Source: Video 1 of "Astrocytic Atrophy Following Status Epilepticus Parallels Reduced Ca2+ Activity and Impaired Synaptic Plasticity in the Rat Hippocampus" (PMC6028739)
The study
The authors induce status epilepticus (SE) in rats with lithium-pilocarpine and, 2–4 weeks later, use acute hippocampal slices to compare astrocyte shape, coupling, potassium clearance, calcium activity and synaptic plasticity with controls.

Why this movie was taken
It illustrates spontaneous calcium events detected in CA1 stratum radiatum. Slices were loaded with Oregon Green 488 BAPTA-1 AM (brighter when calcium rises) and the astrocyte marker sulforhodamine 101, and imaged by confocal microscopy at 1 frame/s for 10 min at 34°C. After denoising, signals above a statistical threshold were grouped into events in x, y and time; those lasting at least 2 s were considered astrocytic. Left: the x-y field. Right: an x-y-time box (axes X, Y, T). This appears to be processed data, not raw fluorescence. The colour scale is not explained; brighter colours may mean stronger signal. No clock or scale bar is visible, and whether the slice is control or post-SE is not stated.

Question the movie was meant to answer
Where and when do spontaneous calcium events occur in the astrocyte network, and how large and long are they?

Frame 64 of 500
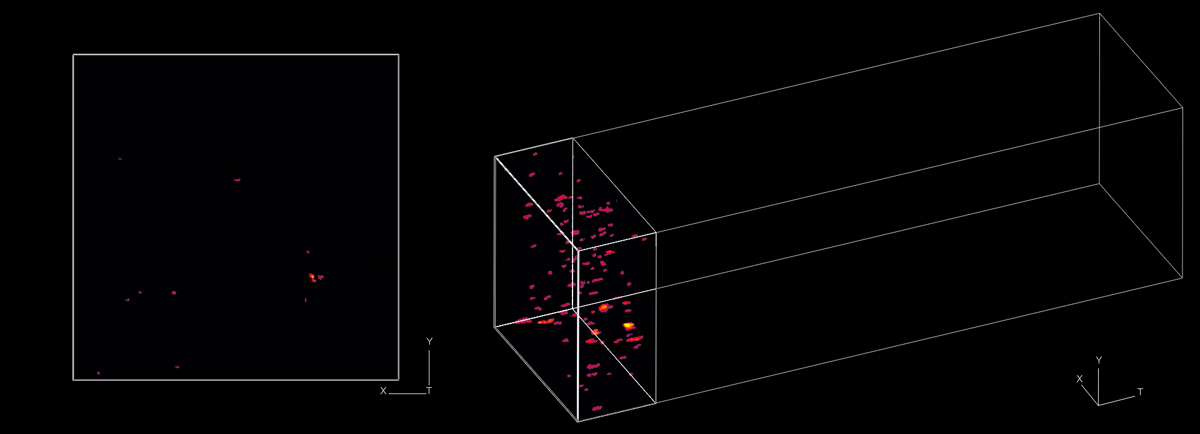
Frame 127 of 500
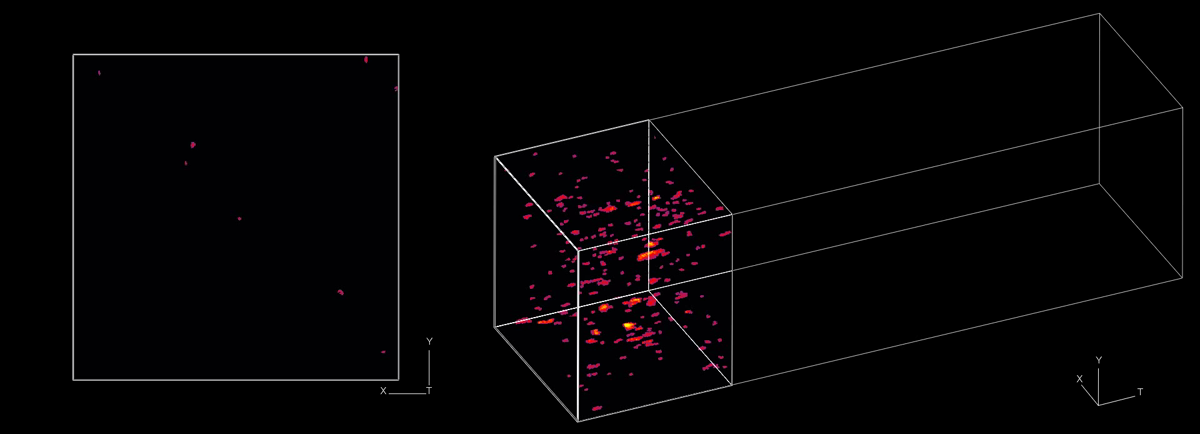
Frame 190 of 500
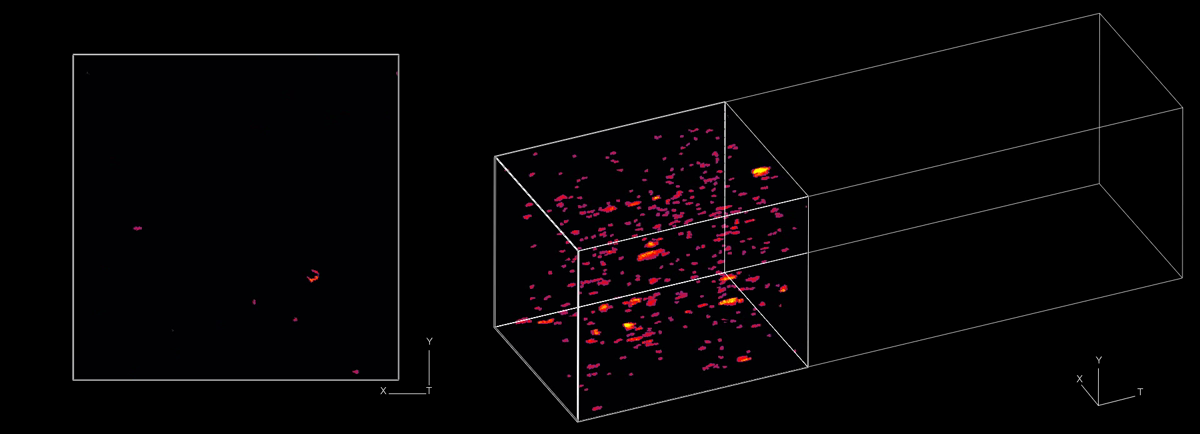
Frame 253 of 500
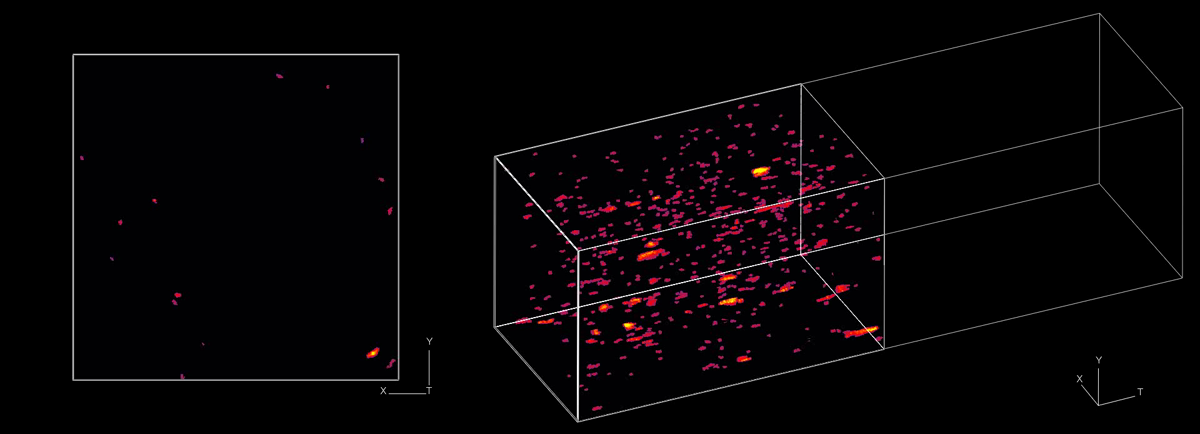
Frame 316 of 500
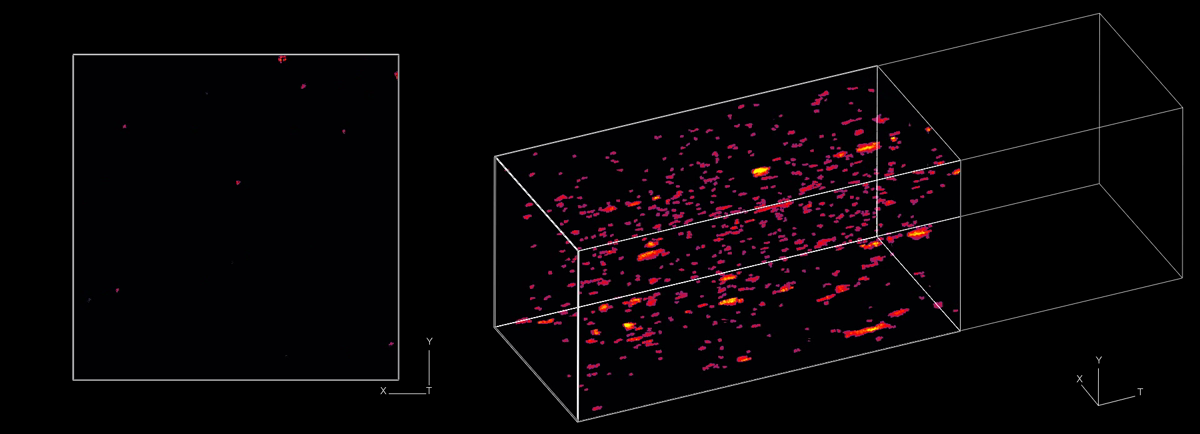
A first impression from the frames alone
Strong calcium events come mostly from a few recurrent hotspots, while weak events are scattered. Seen: bright, broad events return to the same places (ring-shaped site near 33, 57-67, 135-156, 187-196, 320-329, 381-396 and 445-470), and the earlier notes put about three-quarters of strong events at eight sites covering a few percent of the field. Weak events appear almost anywhere. Known: recurrent astrocyte hotspots, often at somata and endfeet, have been described in cortex [PMC4632942]. Inference: the weak and strong events may be two populations, such as process microdomains (or noise) versus somata, thick branches or endfeet, rather than one continuous distribution.

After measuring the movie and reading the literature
Strong astrocyte calcium events return to few spots
In this one hippocampal slice 43 of 59 strong calcium events came from eight small spots, each firing two to nine times in ten minutes, while the far more numerous weak events were spread over the field and no commoner at those spots than nearby.

What cannot be tested comes first: there is no sulforhodamine or resting-dye image of this field and no second movie. Which cells or compartments make these events is therefore unknown, and everything below concerns one slice of unstated group.

The reader's observation holds. I segmented 995 events from the left panel. Of 59 strong ones, 43 lie at eight sites that cover 2.8% of the field, as do 27 of the 28 strongest. Because the sites were picked afterwards, I also asked whether the first half of the movie predicts the second. It does: 68% of 28 later strong events fall within 12 um of an earlier one, against 4% for weak events, and the result survives every threshold I tried. Each site rises and falls separately, with silence between. Sixteen strong events, 27%, lie elsewhere.

Weak events show no preference for these sites: 10 against 12.6 expected from their surroundings (ratio 0.79, interval 0.30-1.29). They are not purely random, though. Away from the hotspots they cluster with one another (668 pairs against 561), and their number swells and fades across the field. I first thought strong events did not share that fluctuation. Thinning the weak events to the same number shows the test has no power, and the two are weakly correlated (r=0.20), so I withdraw it. When strong is defined by size rather than brightness, smaller events are commoner near recurrent sites than chance (25 against 12), which also speaks against a clean split.

The likeliest cause, by inference, is that individual astrocyte bodies or thick branches fire repeatedly. The median footprint, 125 um2, suits this, and in CA1 slices about half of loaded astrocyte bodies are spontaneously active (PMC5501536). Brighter or better-focused cells and slow interneuron signals remain open; the authors themselves say they could not rule out neuronal signal before applying a duration cut.

Two populations are only partly supported. Membership of a hotspot climbs from 0 of 25 at peak 250-275 to 22 of 22 above 450, partly by construction, but event areas fit a single power-law tail. One process with different gain at each site explains the data about as well.

All five figures and the supplement were opened. The paper measures frequency, size and duration; I found no analysis of recurrence. The nearest known result is hotspots in cortical astrocytes (PMC4632942). What is new is small: the field-wide contrast between strong and weak events in this slice.

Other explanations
1. Bright dye or in-focus cells make some pixels easier to detect (about 20% as main cause). For: somata are brighter than neuropil in Fig. 4A; small bright events accompany large ones when strong is defined by size. Against: detection uses dF/F and a statistical threshold, each pixel treated independently; weak detections at the sites are not raised (10 against 12.6, CI 0.30-1.29). That interval still allows about 30% enrichment, and a larger in-focus signal could turn weak events into strong ones. Needs the raw stack.

2. Interneurons or other sulforhodamine-negative cells (about 10%). The authors say they could not rule out neuronal signal and separate it only by duration >=2 s. Not testable here.

3. Movement or focus shifts at bright edges (about 4%). Against: sites fire at different times in separate, long rises; motion was corrected. My earlier argument from non-bursting strong onsets is weak, because 59 events lack power.

4. Static hot pixels or rendering (about 1%). Against: sites are dark between events.

5. For the two-population question: one process with site-dependent gain (about 55%). For: single power-law tails, graded membership. Against: no weak excess at the hotspots.

6. Weak events are mostly threshold noise (about 35%). For: small, with most near the lower size end (median of all events 40.6 um2, 90th percentile 88); field-wide waxing and waning. Against: they cluster locally away from hotspots (668 against 561 pairs), which suggests some real structure or spatially uneven noise, and their rate rises with strong activity (r=0.20, shift p=0.02).

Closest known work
NEAREST: PMC4632942 (passages opened). Awake mouse visual cortex: spontaneous astrocyte calcium domains form hotspots above shuffled surrogates, denser in somata and endfeet; spontaneous hotspots persist in tetrodotoxin in 14 of 19 cells. Same: spontaneous activity returns to fixed spots. Differs: single identified cells in vivo; no comparison of weak with strong.

PMC5501536 (passages opened). Mouse CA1 str. radiatum slices: 49% of bulk-loaded bodies active, 11% hyperactive; within cells 67% focal events occurring randomly, 33% expanded. Same region and preparation; focal-random versus larger events resembles weak versus strong. Differs: preset regions; no test that large events reuse places across a field.

PMC6277884 (passages opened). Kindled rat CA1 slices: repeated somatic transients in sulforhodamine-positive astrocytes. Differs: somata only.

PMC11089000: abstract only. Wu et al. 2014, the detection method, was not found and not read.

LEFT AS NEW: only the field-wide measurement, in one slice, that strong events reuse sites while weak ones (peak <250) show no preference for them.

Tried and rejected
- Fixed pixels or rendering: sites dark between events.
- Fragments of one long event: merged, recurrence stayed.
- Post-hoc site choice: split-half positive at every threshold from 260 to 450.
- WITHDRAWN: my claim that strong events do not share the weak events' waxing and waning. Weak events thinned to 59 give the same Fano (mean 1.07 and 1.02), so the test has no power; strong activity is also lower in weak-quiet frames (0.82 against 1.50) and correlates with weak activity (r=0.20, p=0.02).
- Regular one-per-astrocyte spacing: not supported (p=0.15).
- Two size classes: not required. Power law for duration failed (p=0.00), probably from frame rounding, not used.
- Near-absence of the weakest events at hotspots (peak <230: 2 against 8.3 within 12 um): not claimed; one of many cuts, and at <250 the deficit is not clear (6 against 8.7).
- Ten searches planned, eight run plus one method search: no paper found testing weak against strong event location over a field.

